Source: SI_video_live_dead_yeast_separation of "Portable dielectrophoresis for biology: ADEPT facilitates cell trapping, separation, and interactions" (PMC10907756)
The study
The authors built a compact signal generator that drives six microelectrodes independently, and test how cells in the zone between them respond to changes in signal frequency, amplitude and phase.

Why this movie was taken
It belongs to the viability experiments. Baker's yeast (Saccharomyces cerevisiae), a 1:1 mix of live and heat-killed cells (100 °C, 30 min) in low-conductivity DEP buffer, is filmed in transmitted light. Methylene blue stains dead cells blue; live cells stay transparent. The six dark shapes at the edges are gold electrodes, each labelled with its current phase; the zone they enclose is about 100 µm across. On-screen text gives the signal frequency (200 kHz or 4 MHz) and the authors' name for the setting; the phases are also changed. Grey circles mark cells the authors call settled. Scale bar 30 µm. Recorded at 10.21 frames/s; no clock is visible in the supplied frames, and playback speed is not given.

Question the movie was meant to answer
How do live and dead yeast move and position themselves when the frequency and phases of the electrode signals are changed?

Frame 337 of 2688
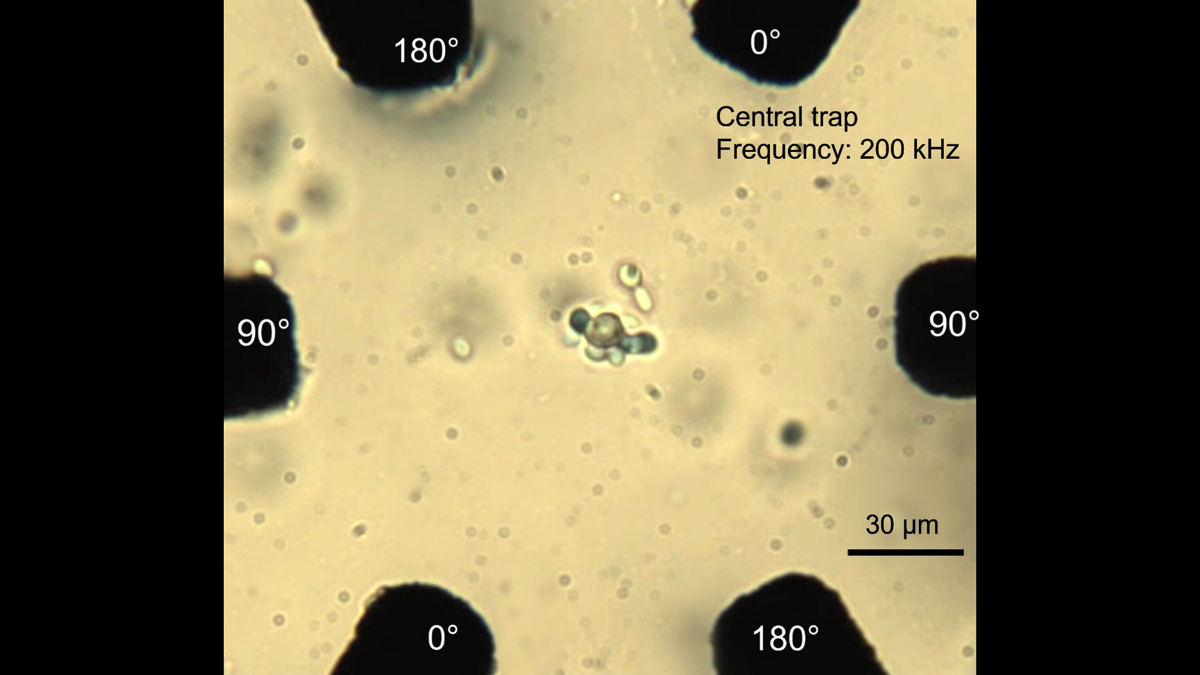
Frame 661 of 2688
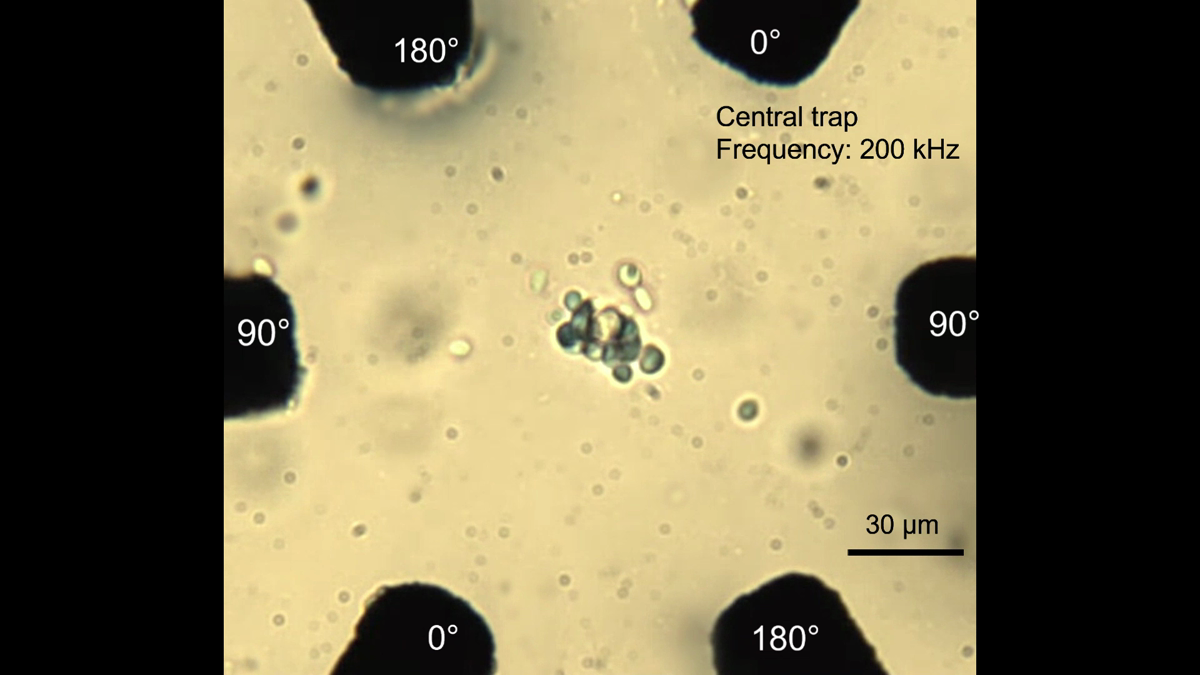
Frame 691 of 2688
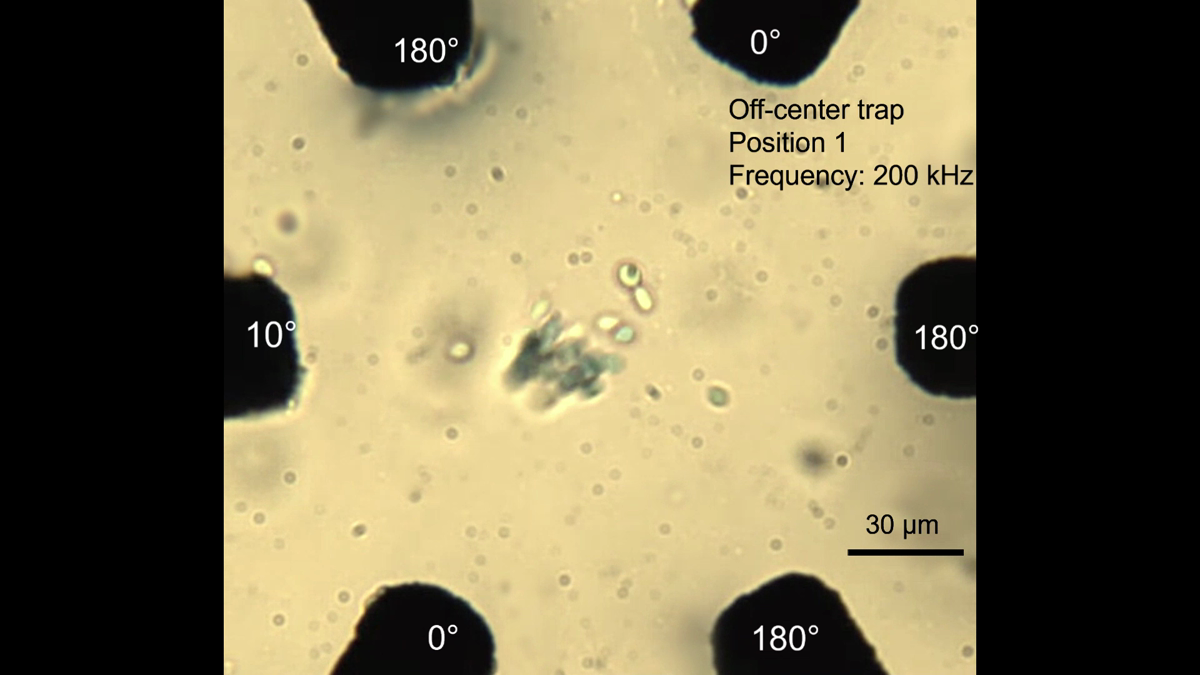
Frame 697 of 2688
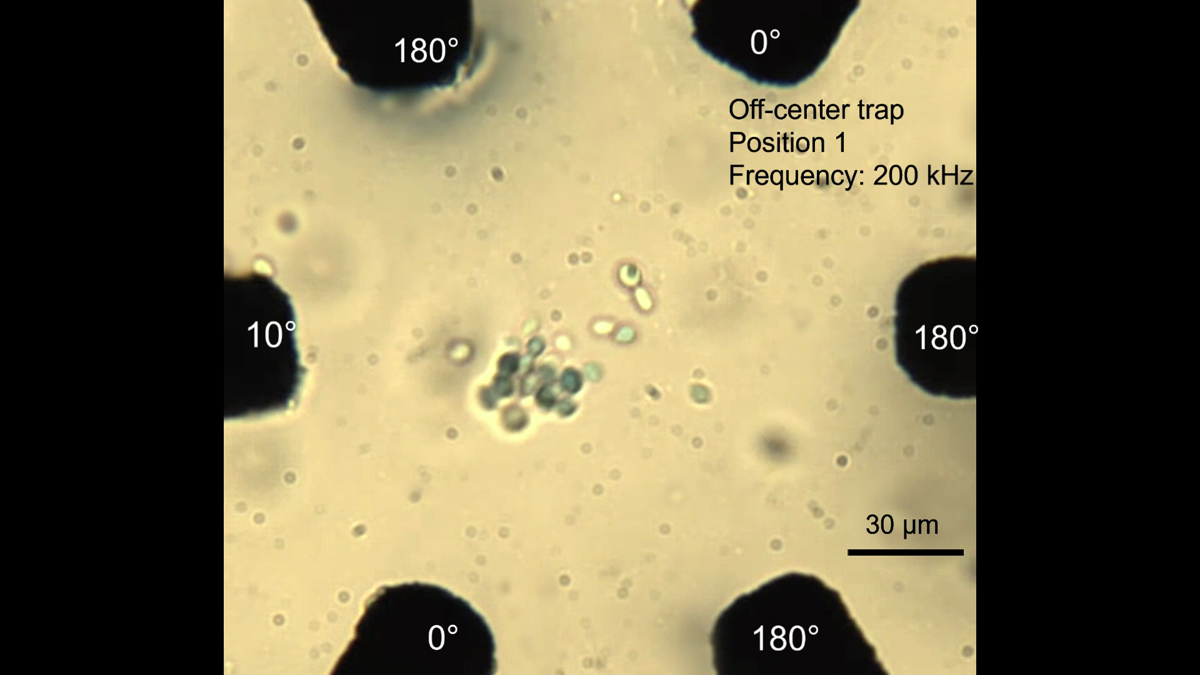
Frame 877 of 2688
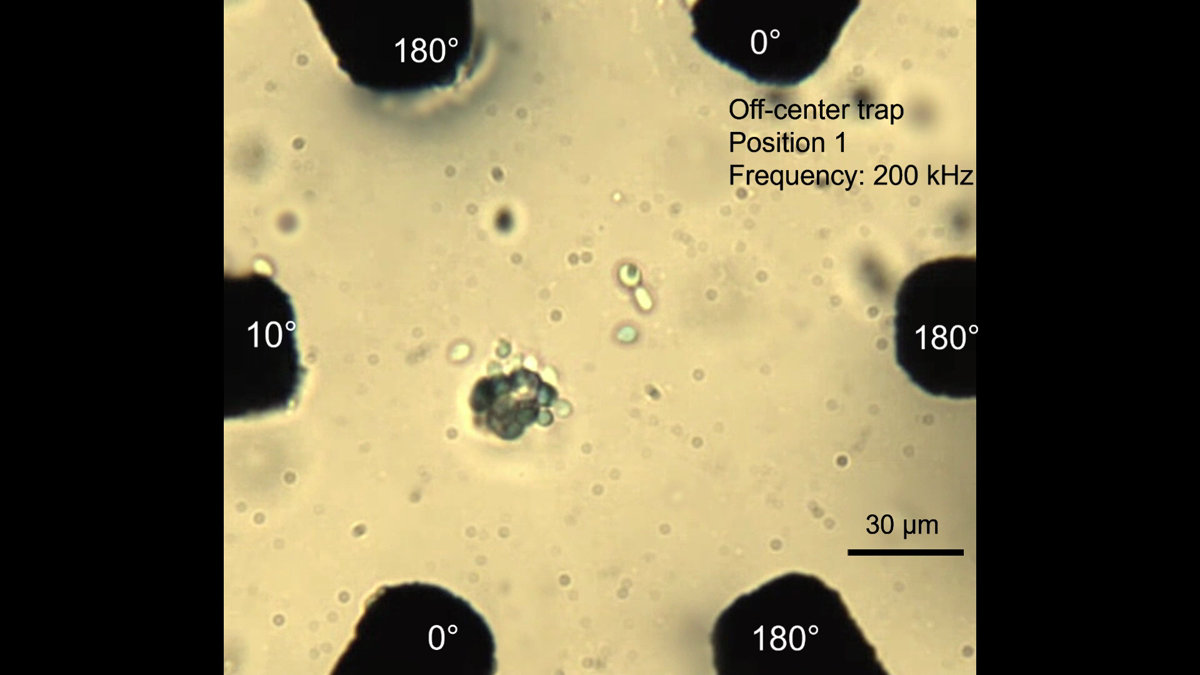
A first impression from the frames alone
Recruitment at 200 kHz is handed: cells queue mainly along one diagonal. Seen: in frames 460-661 arrivals line up mainly through the two gaps where 90° meets 180°, and the matching 0°/90° gaps supply few. The central phase set looks the same after a half turn, and its field strength should also be mirror-symmetric, so ordinary negative DEP alone gives no reason to prefer one diagonal. Two streams related by a half turn are what a phase-handed effect would produce: travelling-wave DEP or travelling-wave electrohydrodynamic flow, both of which change sign with the order of phases. I earlier noted the opposite streams and explained the mixed traffic by generic circulating flow. A chance excess of cells on that diagonal remains possible.

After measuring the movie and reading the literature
Yeast queue along one diagonal; cause unproven
In one run of a six-electrode trap, 17 of 22 late inward cell tracks started in two opposite gaps, but a second run did not repeat that (39 of 82), and nothing measured shows that a handed rotating-field effect is the cause.

No movie reverses the phase order, so the test that would decide the cause is missing. What follows is narrower than a mechanism.

The queue is real in this movie. In frames 221-685, 17 of 22 inward tracks start in the two named gaps and 20 of 22 end there; in frames 460-661, 292 of 320 detections lie there, though slow cells are counted repeatedly. The line is tilted -20 to -27°. In the first seconds of capture it is absent: 3 of 13 inward tracks. Traffic is also two-way, with 6 of 30 moving tracks going outward.

The gap preference does not repeat. In the other viability run, apparently on the same chip, 39 of 82 inward tracks start in those gaps and 33 in the mirror pair. Ends do shift to the diagonal (56 of 82), but in that run's second central period both starts and ends are 5 of 12, and its occupancy axis is flatter, -22 to -7°.

A handed force should turn cells in one sense, as in published rotating-field work. In the main streaming window turning is 9 against 9, with fitted swirl 1.3° but a wide interval, -6 to 24°. That excludes the strongest simulated handed forces and not moderate ones. In the second run raw turning favours clockwise, 48 against 26, yet the swirl fitted after allowing for start angle is +4.8° (-3 to 12), of opposite sign; uneven starts may explain the raw excess, which is my inference.

The first reader's symmetry argument needs the printed phases to be true on each electrode. In my model they misplace both off-centre traps, live cells gather where they predict weak field, and the two published label versions disagree. This weakens the argument without replacing it. No exact-90° wiring that fits the traps gives the diagonal, phases nearer 180° give the wrong angle near the centre, and plain-DEP simulations concentrate arrivals at only 0.03-0.23, against observed occupancy strengths of 0.72-0.80. Simulated handed forces are also too weak (at most 0.37), though some match the angle.

My preferred reading, at about 45%, is an uneven ordinary trap fed unevenly; supply alone has about 30% and a handed effect about 15%. Seen: the queue in one run, partial convergence in part of another. Untested: every cause. The source paper draws six symmetric arrows in Fig. 4b and says nothing of arrival paths in what I read.

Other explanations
1. Uneven supply as the main cause, about 30%. For: the gap preference does not repeat (39 of 82); early capture shows none (3 of 13). Against: end sectors shift to the diagonal in MOESM4 period 1 (56 of 82).

2. Phase-handed twDEP or travelling-wave flow, about 15%. For: the nominal sequence has a rotating part; the authors report yeast rotation at 300 kHz, 20 Vpp; some simulated cases match the axis: trap-consistent wirings with |Im K/Re K| = 1 give -30 to -33° (swirl 36-41°), and E2/E5 at 140° with ratio 0.5 gives -24 to -27° (swirl 12-13°). MOESM4 raw turning is unequal, 48 clockwise and 26 counter-clockwise of 82, mean -4.9 ± 3.2°. Against: after allowing for start angle the fitted swirl is +4.8° (-3 to 12) there, opposite in sign to the raw mean; the excess may come from 26 tracks starting below the left arm (inference). In the main movie turning is 9 and 9. The 36-41° cases lie outside every interval except none for MOESM4 period 1 or main; the 12-13° case and the 17-20° main-label case lie inside the main streaming-window interval (-6 to 24), so moderate handed forces are not excluded there. Simulated concentration is weak too (at most 0.37).

3. Standing, mirror-even convection as sole cause, about 5%. For: outward and inward traffic coexist and cells change focus. Needs tracers.

4. Detection artefact, about 2%. Streams are visible by eye.

About 3% is left for causes not considered.

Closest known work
Nearest opened: PMC7143223 (keyword passages). Planar rotating-field chamber with conventional DEP plus a calculated twDEP force circulating round the centre. Same: phase-shifted planar ring and a negative-DEP centre. Differs: no arrival streams; the predicted handed force is circulation.
PMC6190253 (keyword passages): rotating-field electrothermal flow, one horizontal whirlpool plus vertical vortex pairs. Same: phase-shifted planar electrodes. Differs: fluid study with four electrodes, no cells queuing.
PMC6189918 (not opened): analytical field model for electrode arrays.
PMC10907756 (source): phase moves the trap. Its earlier ADEPT paper (ref. 33) was not available to me.
Left as new: only the description of a slanted queue in one run, with partial convergence in a second; no new mechanism.

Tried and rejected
- Early capture as an internal comparison: 3 of 13 inward tracks on the diagonal, 35% of detections.
- Swirl against two-sided convergence, with bootstrap: no significant swirl, but the interval in the streaming window is wide (-6 to 24°), so my earlier use of the pooled window overstated the exclusion.
- Raw turning in MOESM4 is unequal (48 against 26) and is now reported.
- Median angle to the -25/155° axis falls only from 16.7 to 13.5° in main frames 221-685, and from 29.1 to 21.8° in MOESM4 period 1.
- Convergence in MOESM4 period 2: sectors unchanged (5 of 12), although the median angle fell from 51.7 to 33.2°; axis -21° with interval -54 to 53°.
- Real and ideal geometry with printed phases: no clear -25° valley. All field runs share a 4 µm grid; weak anisotropies are unreliable.
- 12 ring assignments and 720 wirings: 8 fit the traps, none the diagonal at exact 90°.
- Inertialess single-height twDEP simulations: no flow, gravity or vertical motion.
- Not run: reversed phase, tracers, even seeding, measured voltages (none available).

